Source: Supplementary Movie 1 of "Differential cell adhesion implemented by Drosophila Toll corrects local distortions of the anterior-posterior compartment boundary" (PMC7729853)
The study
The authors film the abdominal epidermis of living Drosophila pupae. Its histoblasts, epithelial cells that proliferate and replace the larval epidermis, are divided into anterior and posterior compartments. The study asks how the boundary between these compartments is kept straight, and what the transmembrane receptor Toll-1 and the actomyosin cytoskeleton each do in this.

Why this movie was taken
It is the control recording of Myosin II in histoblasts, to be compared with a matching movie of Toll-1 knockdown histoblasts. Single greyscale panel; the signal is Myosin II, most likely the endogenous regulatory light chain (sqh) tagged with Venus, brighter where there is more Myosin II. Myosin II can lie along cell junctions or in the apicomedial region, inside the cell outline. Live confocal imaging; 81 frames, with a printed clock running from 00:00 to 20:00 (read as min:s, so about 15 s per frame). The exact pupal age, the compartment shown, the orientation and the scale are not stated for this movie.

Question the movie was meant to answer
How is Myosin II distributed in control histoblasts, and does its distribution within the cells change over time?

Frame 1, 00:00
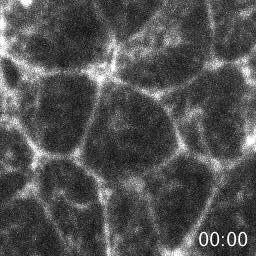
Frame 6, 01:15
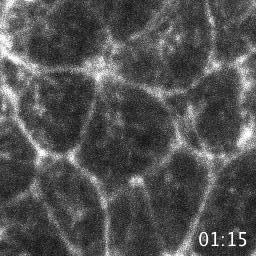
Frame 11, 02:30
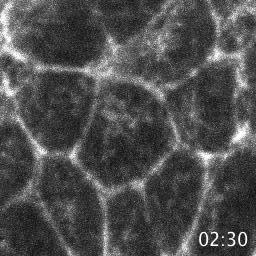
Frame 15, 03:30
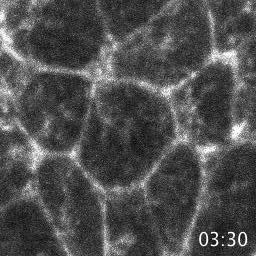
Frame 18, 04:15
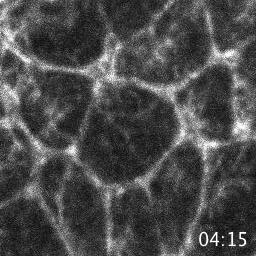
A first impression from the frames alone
A slow, net junction shortening lies under the reversible pulses: a possible neighbour exchange in progress. Seen: at 00:00 the left-hand cell meets the lower-left cell along a clear, roughly horizontal contact with a dense vertex at each end. The contact looks shorter by 06:45-08:00, does not shorten further or recovers slightly around 10:15-10:45, and from 17:30 to 20:00 the two vertices sit close together. By eye the final contact is about a third to a half of its initial length. The notes followed apical area and found no net constriction; this contact seems to change in one direction. Known: in other epithelia, a junction that shrinks to a four-way vertex precedes a T1 neighbour exchange. Inference: small pulses might be ratcheted into junction loss, which would bring the central cell into contact with the far-left cell. No exchange is completed, and tilt or drift could hide a vertex.

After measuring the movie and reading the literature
One cell contact halves but does not vanish
In living fly pupal skin, one of seven measurable contacts between cells shrank to about half its length over 20 minutes, mostly as one of its corners moved, but it shrank unevenly, stalled, and no cells swapped neighbours.

The decisive tests cannot be run here: there is no membrane marker, no z-stack and no footage after 20 minutes. So whether this contact later vanishes, recovers, or is partly hidden by tilt stays open.

What is seen is one contact, between the left and lower-left cells, that falls from about 35 px to 16-19 px, roughly 2.2 to 1.1 µm by matching the published scale bar (inference). It is not a steady decline: it shortens, partly recovers at 10-12 minutes, drops again and stalls. Values near zero depend on smoothing, and two vertices remain visible. The central and far-left cells gain no lasting contact.

It is uncommon in the material. Of 7 contacts in this movie that could be tracked cleanly, it alone halved. In Movie 3, 2 of 32 did, one of them at the compartment boundary; in Movie 4, 0 of 7. Movies 3 and 4 run for 61 frames and carry a different marker, and few contacts pass the filters in Movie 4, so these counts are not a rate and say nothing about Toll-1. Movie 2 could not be measured.

Up to about 15 minutes most of the shortening is movement of the right-hand vertex, about 18 px left, while the left vertex moves 1 px along the contact but 8 px up. The adjoining contact grows in step (r=-0.84 for 8-frame differences, 0 of 37 shifted controls as extreme). This fits border passing from the left cell to the central cell. Three measurements qualify it: the sum of the two contacts rises from 86 to 100 px, the far end of the adjoining contact also moves, and over the whole movie both vertices move by similar amounts on one drift reference.

A ratchet driven by medial Myosin is not shown. None of the three cells gives coupling beyond shifted controls, but only a strong coupling would have been found.

The paper uses the same central cell to show medial pulses (Supp. Fig. 6a) and reports pulsatile vertex sliding with reciprocal junction lengths at the compartment boundary (Fig. 5, Supp. Fig. 6e,g). It does not mention this contact in the passages read. The nearest independent result is reversible junction fluctuation in pupal notum (PMC5703647); vertex sliding is known in germband (PMC6037471).

Conclusion: a real, partial shortening of one contact, most likely a large fluctuation through vertex movement, about 65%. A future exchange is possible but untested, and nothing wider than this one contact is claimed.

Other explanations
1. Early, stalled T1 exchange (about 30% that it completes later; can coexist with the best explanation). For: net shortening, rare among contacts (1 of 7), would bring cells 3 and 4 together. Against: no lasting 3-4 contact, plateau for the last 6-7 min. Cannot be settled with this movie.
2. Ratchet by medial Myosin pulses (about 10%). Against: rate of contact change against medial Myosin, cells 1-3: r=0.33, 0.22, -0.14 over the full movie and -0.10, 0.26, -0.09 over f1-61, inside the 95% null of 0.47-0.56. Only strong coupling could be detected, and the positive check (Myosin against the same cell's area change) was weak, |r| at most 0.39.
3. Tilt, focus or drift as main cause (about 10%). For: late sideways motion, brightness steps, no z-stack. Against: halving largely precedes the late motion; vertices move differently after drift correction.
4. Thick Myosin vertices masking length (about 10% for the whole effect; likely for near-zero values).

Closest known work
Nearest: PMC5703647 (Curran 2017, passages opened): in pupal notum, junction lengths fluctuate, some pass through zero, T1s are reversible. Same: fluctuating contact. Differs: other tissue, no medial pulses there.
PMC7729853 (source, passages opened): same tissue, reciprocal junction lengths by vertex sliding; differs in that it concerns the A/P boundary.
PMC6037471 (passages opened): germband vertices slide independently, total interface length conserved, ratcheted with area oscillation. Differs: embryo, and the sum here is not conserved (86 to 100 px).
PMC5589913, PMC4775222: search abstracts only. PMC8335404: searched, no junction-length data in the passages. PMC2729351 (abdominal cell rearrangements, 2009) not available, so known histoblast rearrangement rates are unchecked.
Left as new: one contact in one movie, away from any marked boundary. Compartment is not labelled in Movie 1, so even that is an assumption.

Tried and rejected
- Completed T1: 3-4 contact in at most 5 of 81 frames.
- True zero length at f62-66: setting-dependent, not seen in raw crops.
- Monotonic shortening: partial recovery at f42-50.
- My own earlier claim that only one vertex moves throughout: holds along the contact to f61, not over the whole movie.
- My earlier claim of agreement in every frame to f61: only block medians agree.
- My earlier use of both Movie 3 cases as ordinary examples: 10-6 is an A/P boundary contact. Contact 11-8, which lengthened, joins two posterior cells, again the published effect.
- Pure length-conserving slide: sum rises 86 to 100 px.
- Medial Myosin or area coupling: none beyond shifted controls.
- Automatic lengths in Movie 2: failed.

